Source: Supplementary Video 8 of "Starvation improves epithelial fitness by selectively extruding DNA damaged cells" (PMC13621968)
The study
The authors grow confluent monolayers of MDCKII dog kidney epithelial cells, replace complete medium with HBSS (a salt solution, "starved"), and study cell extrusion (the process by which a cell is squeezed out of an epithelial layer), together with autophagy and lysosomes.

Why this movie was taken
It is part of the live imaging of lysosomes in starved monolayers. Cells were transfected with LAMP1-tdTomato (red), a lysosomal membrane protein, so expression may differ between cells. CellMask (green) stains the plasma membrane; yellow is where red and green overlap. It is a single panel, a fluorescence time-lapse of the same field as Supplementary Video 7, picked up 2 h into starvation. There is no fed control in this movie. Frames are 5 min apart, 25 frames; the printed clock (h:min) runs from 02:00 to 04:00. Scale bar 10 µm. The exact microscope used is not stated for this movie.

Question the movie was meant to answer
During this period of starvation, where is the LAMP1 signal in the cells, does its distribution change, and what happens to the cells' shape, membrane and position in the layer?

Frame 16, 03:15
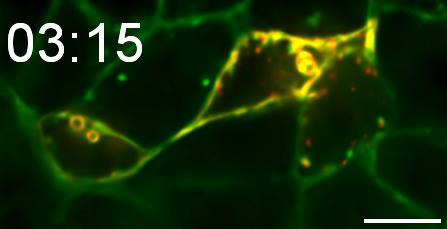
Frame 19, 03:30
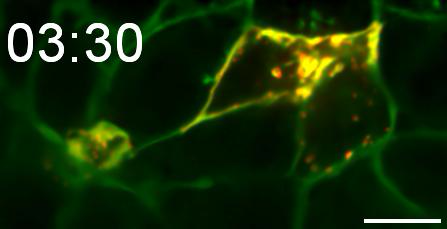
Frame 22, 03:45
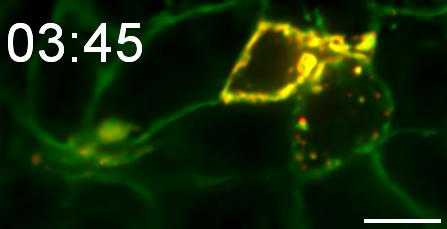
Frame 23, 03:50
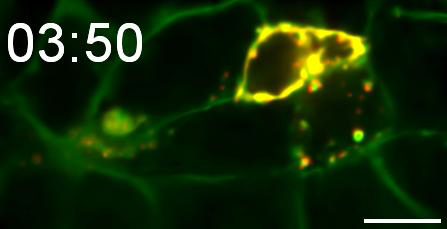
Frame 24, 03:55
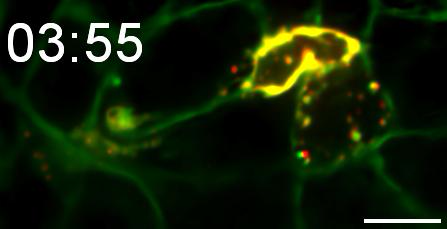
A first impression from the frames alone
Large LAMP1 rings disappear within one interval in both cells as the adjacent border thickens. Seen: the far cell's two rings, which had persisted for about 15 min, are present at 03:20 and gone at 03:25, when LAMP1 and CellMask thicken on the border they lay beside; fast collapse follows. In the central cell, rings still visible at 03:45 become a solid clump at 03:50 as its border becomes a thick band. The same order in two cells is more than a single coincidence. Inference: ring loss may be lysosome fusion with the plasma membrane, loss of lumen volume, rupture, or compression. The central cell was already contracting for about 15 min, so ring loss cannot be what started its contraction.

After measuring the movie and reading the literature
Lysosome ring loss is not one shared step
Large ring-shaped lysosomes stop being visible in two starved cells that are being lost from the layer, but the two cells do not follow the same order, neither shows the proposed coupling to the membrane, and why the rings vanish cannot be decided from single-plane images.

The decisive tests, volumetric imaging, a luminal pH reporter and surface LAMP1, are absent, so this movie cannot tell why the lysosome rings disappear. What can be tested is whether two cells share the stated sequence: rings lost in one 5-min step as LAMP1 and CellMask thicken on the adjacent border. They do not (0 of 2 cells).

In the far cell the rings are indeed present at 03:20 and gone at 03:25, leaving a compact bright blob. CellMask rises on that border, but LAMP1 does not (70.5 to 67.0), and in-plane LAMP1 falls by 20%. The frame also has the movie's largest rise in green haze, and bright LAMP1 pixels rebound in the next frame. The cell was already shrinking: it lost 17% of its area in the previous interval with both rings intact. An earlier ring loss, after 02:35, lasted about 25 min and was not followed by collapse.

In the central cell, rings fade rather than vanish. Red lumen depth falls from 0.38 to 0.10 at 03:20-03:25 and flickers until 03:50; the green channel, less clipped, shows an uneven decline from about 03:10. Border LAMP1 doubles only at 03:45, while a trace of lumen remains, and the organelle body is still there at 03:50 and 03:55. Here measured area stays near 100 um2 until 03:40, then falls to 82 and 60. So most ring fading precedes contraction, the opposite of the far cell. This contradicts the first reader's premise that the central cell was already contracting, and my own first draft, which said shrinkage came first in both.

I infer a mixture: movement relative to the optical plane, chiefly in the far cell, and packing or shrinkage of lumens in the central cell. Against a pure focus artefact, haze does not correlate with central ring depth, and another ring in that region resolves at 03:40-03:45; clipping did not rise at 03:25. Membrane fusion remains possible, since partial fusion need not release membrane protein (PMC439782), but nothing here favours it. Early lumen closure before contraction is the most interesting reading left, seen in one cell.

The source paper proposes lysosomal exocytosis and cites these videos as consistent with it, but its text and legends do not describe rings; no figure image was available. No other opened movie can test the event. In Video 7, earlier in the same field, the far cell had no detected lumens in 31 sampled frames, so its rings appear later; there is no fed control.

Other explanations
1. Lumen shrinkage or compression inside intact organelles, as a real change before contraction (about 25%). For: central contrast falls before area does, body persists, focus and clipping do not account for it. Against: one organelle cluster in one cell; merging of packed rings or axial overlap looks the same; far cell has the opposite order. External compression specifically is weakened because the cell had not yet contracted.
2. Fusion with the plasma membrane (about 12%). For: rings lie by the border; central border LAMP1 doubles at f21-22; secretome in the paper. Against: far border LAMP1 does not rise; the central body remains; main central ring fading is 15-20 min before border brightening. Caveat: wild-type lysosomal membrane proteins may stay put in partial fusion (PMC439782), so a flat border does not exclude it.
3. Rupture (about 3%). Against: low galectin-3 in STICE cells before extrusion, a population result, not these cells.
4. Ring loss starts contraction (about 5%). For: the order fits in 1 of 2 cells (central). Against: far cell contracts first, and its earlier ring loss at f8-9 had no such result.
The central border brightening may be membrane packed into a shorter perimeter; untested.

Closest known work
Nearest opened: PMC13621968 (source): same cells, proposes lysosomal exocytosis before extrusion; rings not described. What is left as new is only the description of rings and their different timing in two cells.
PMC439782 (opened, two abstract/reference passages): TIRF of single-lysosome exocytosis in mouse fibroblasts; partial fusion in wild type. Same fusion question with suitable optics; no epithelium or extrusion.
PMC6023832 (opened, passages): giant endocytic vacuoles in pancreatic acinar cells rupture or fuse with the plasma membrane; different organelle and cell.
PMC7764620 (not opened, search result): lysosomal exocytosis review.
Six searches returned nothing on ringed lysosomes timed to extrusion.

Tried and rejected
Shrinkage-first in both cells: rejected, 1 of 2. Focus alone: not sufficient (Spearman -0.01; a ring resolved at f21-22). Clipping as cause of the f18 drop: rejected. Threshold segmentation, first far-cell watershed in f16-19, annulus templates and central filled area failed or were unreliable. The far-cell watershed still clips the ring-side edge in some frames and the cell is cut by the image edge in early frames. One Video 7 script gave no output; rerun on every fourth frame. Attempt to read media-8 as a supplement: not available.

